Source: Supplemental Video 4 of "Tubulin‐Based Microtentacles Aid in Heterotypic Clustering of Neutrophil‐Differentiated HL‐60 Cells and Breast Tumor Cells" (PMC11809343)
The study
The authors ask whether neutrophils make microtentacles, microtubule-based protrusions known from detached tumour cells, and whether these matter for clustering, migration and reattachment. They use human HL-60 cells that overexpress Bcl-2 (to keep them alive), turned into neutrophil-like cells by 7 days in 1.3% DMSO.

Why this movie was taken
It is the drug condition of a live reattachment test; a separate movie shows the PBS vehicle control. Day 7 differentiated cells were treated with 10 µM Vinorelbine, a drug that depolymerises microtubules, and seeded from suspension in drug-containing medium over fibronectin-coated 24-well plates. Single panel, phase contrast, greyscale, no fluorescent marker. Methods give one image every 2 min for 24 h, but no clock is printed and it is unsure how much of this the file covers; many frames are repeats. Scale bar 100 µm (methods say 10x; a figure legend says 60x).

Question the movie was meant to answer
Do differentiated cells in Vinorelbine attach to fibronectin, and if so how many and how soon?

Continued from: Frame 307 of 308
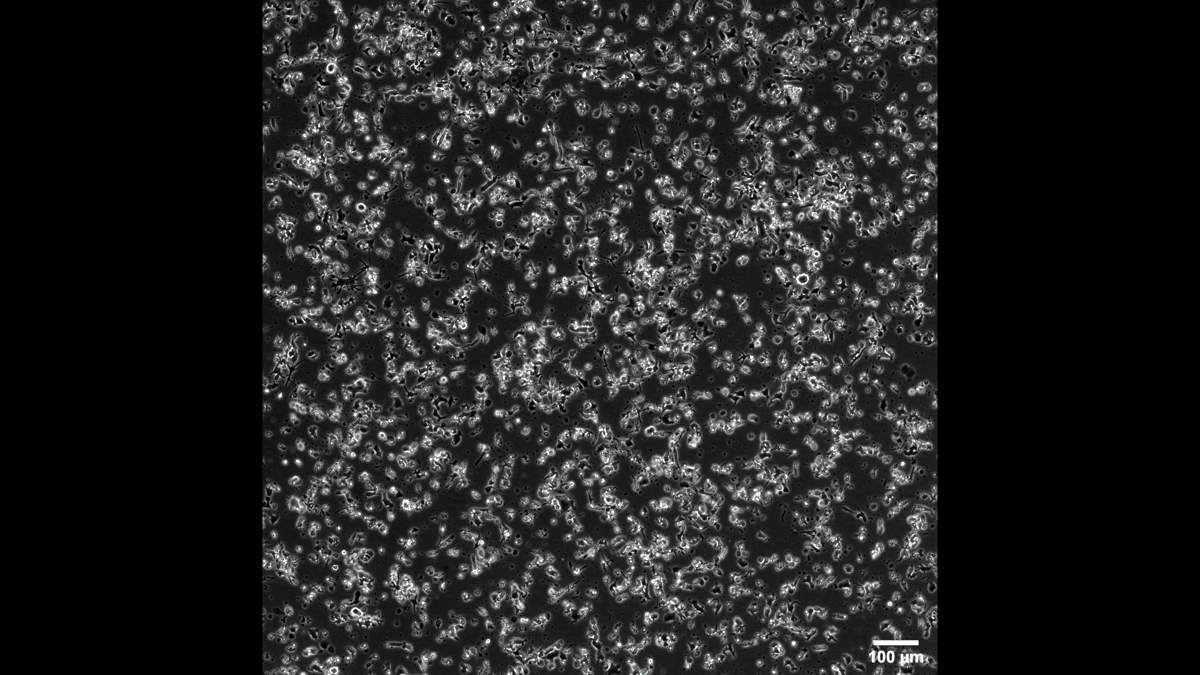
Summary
DMSO-matured HL-60 cells probably hold fibronectin through integrins coupled to actin, while Vinorelbine should remove microtubules; neither is labelled here. The file holds 103 different images, each shown about three times. Times are frame numbers, because the interval between images is not certain.

At frame 1 most cells were settled but round and phase-bright, and a few already had dark, tapering processes. Out-of-focus rings were nearly gone by frame 16, so settling was largely complete. Spreading was then recruited cell by cell: a cell flattened and stayed near the three-pronged cell by frame 25, and multi-pronged cells were clearly commoner by 40 and 70. The area of dark, flattened cells reached half its maximum near frame 64, about 90% by 148, and its peak near 200. It then slipped by roughly a tenth while round cells became somewhat commoner. The PBS and untreated differentiated movies show a similar late slip, so it need not be a drug effect.

Anchored cells kept remodelling in place, probably by actin protrusion against myosin tension. Looser cells gathered and dispersed around them, probably by crawling with weak cell-cell contacts, although the upper-right clump persisted. The plateau is not quiet: successive images resemble each other most at about frames 40 to 70, then progressively less to the end, so shapes and neighbours turn over faster even as net spreading stalls.

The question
The movie answers partly. Yes, differentiated cells attach to fibronectin in Vinorelbine: frames 1, 40 and 178 show a rise in dark, flattened, multi-pronged cells, and several kept their sites while changing shape, which argues for living adhesion. Undifferentiated cells in the companion movie stay mostly round throughout, so the change is not just settling.

How many can be given only as indices. Separable dark, flattened objects rise from about 1 at the start to about 215 near frames 178 to 202 and end near 160, but many spread cells are paler or hidden in clumps, rounded cells may be tethered, and some dark cells may be dying. How soon: a few before frame 1, half of the dark area by frame 64, a plateau from about 150 to 200. Frame 64 is roughly 40 minutes into the record if images are 2 min apart, or about 5 hours if they span 24 h; the movie cannot say which.

Compared with PBS, attachment looks less complete. The very bright halo typical of rounded cells shrinks by about 40% at most here, against about 80% in PBS, although this field is more crowded and clumped. The half-rise of dark area is similar (frame 64 here, 61 in PBS, 49 in untreated cells), so a clear delay relative to PBS is not shown. These are single fields; replicate counts after a wash and a tubulin stain are still needed to give a fraction and show drug action.

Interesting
1. Long dark processes are of two kinds. Flexible ones, some 50 to 70 µm long, bend and straighten at one site (about frames 241 to 292), and may be stuck tails. A straight rod of about 30 µm in the lower left looks like one object through most of frames 55 to 307, turning at nearly constant length, so it may be an inert fibre or dead cell pushed by neighbours. In T cells, nocodazole prevents a stable uropod and alters Rho/ROCK-driven movement (PMC2808253), so a rear-release fault is plausible but unproven. Live membrane, actin and tubulin labels with a viability dye, plus ROCK inhibition, would separate these.

2. Some cells lose and regain prongs without leaving their site, most clearly left of centre at frames 250 to 277. Protrusion and contraction may alternate over durable adhesions. Microtubule disruption elsewhere enlarges integrin adhesions and slows their turnover through RhoA-driven contractility (PMC4272306), which would suit such lasting grips. I am fairly confident of the behaviour, not the cause. Test with blebbistatin, GEF-H1 knockdown and β1 or β2 blocking antibodies.

3. A very bright, rounded cell about 20 µm across below the upper-right clump stays put as neighbours come and go (about frames 250 to 307). It could be tethered, dying, or an incompletely differentiated cell, perhaps arrested in mitosis. Similarly large bright cells occur in the undifferentiated movie without drug, so mitotic arrest is not needed to explain it. Confidence is low. DNA, phospho-histone H3, CD11b and annexin V staining, with a gentle wash, would distinguish these.

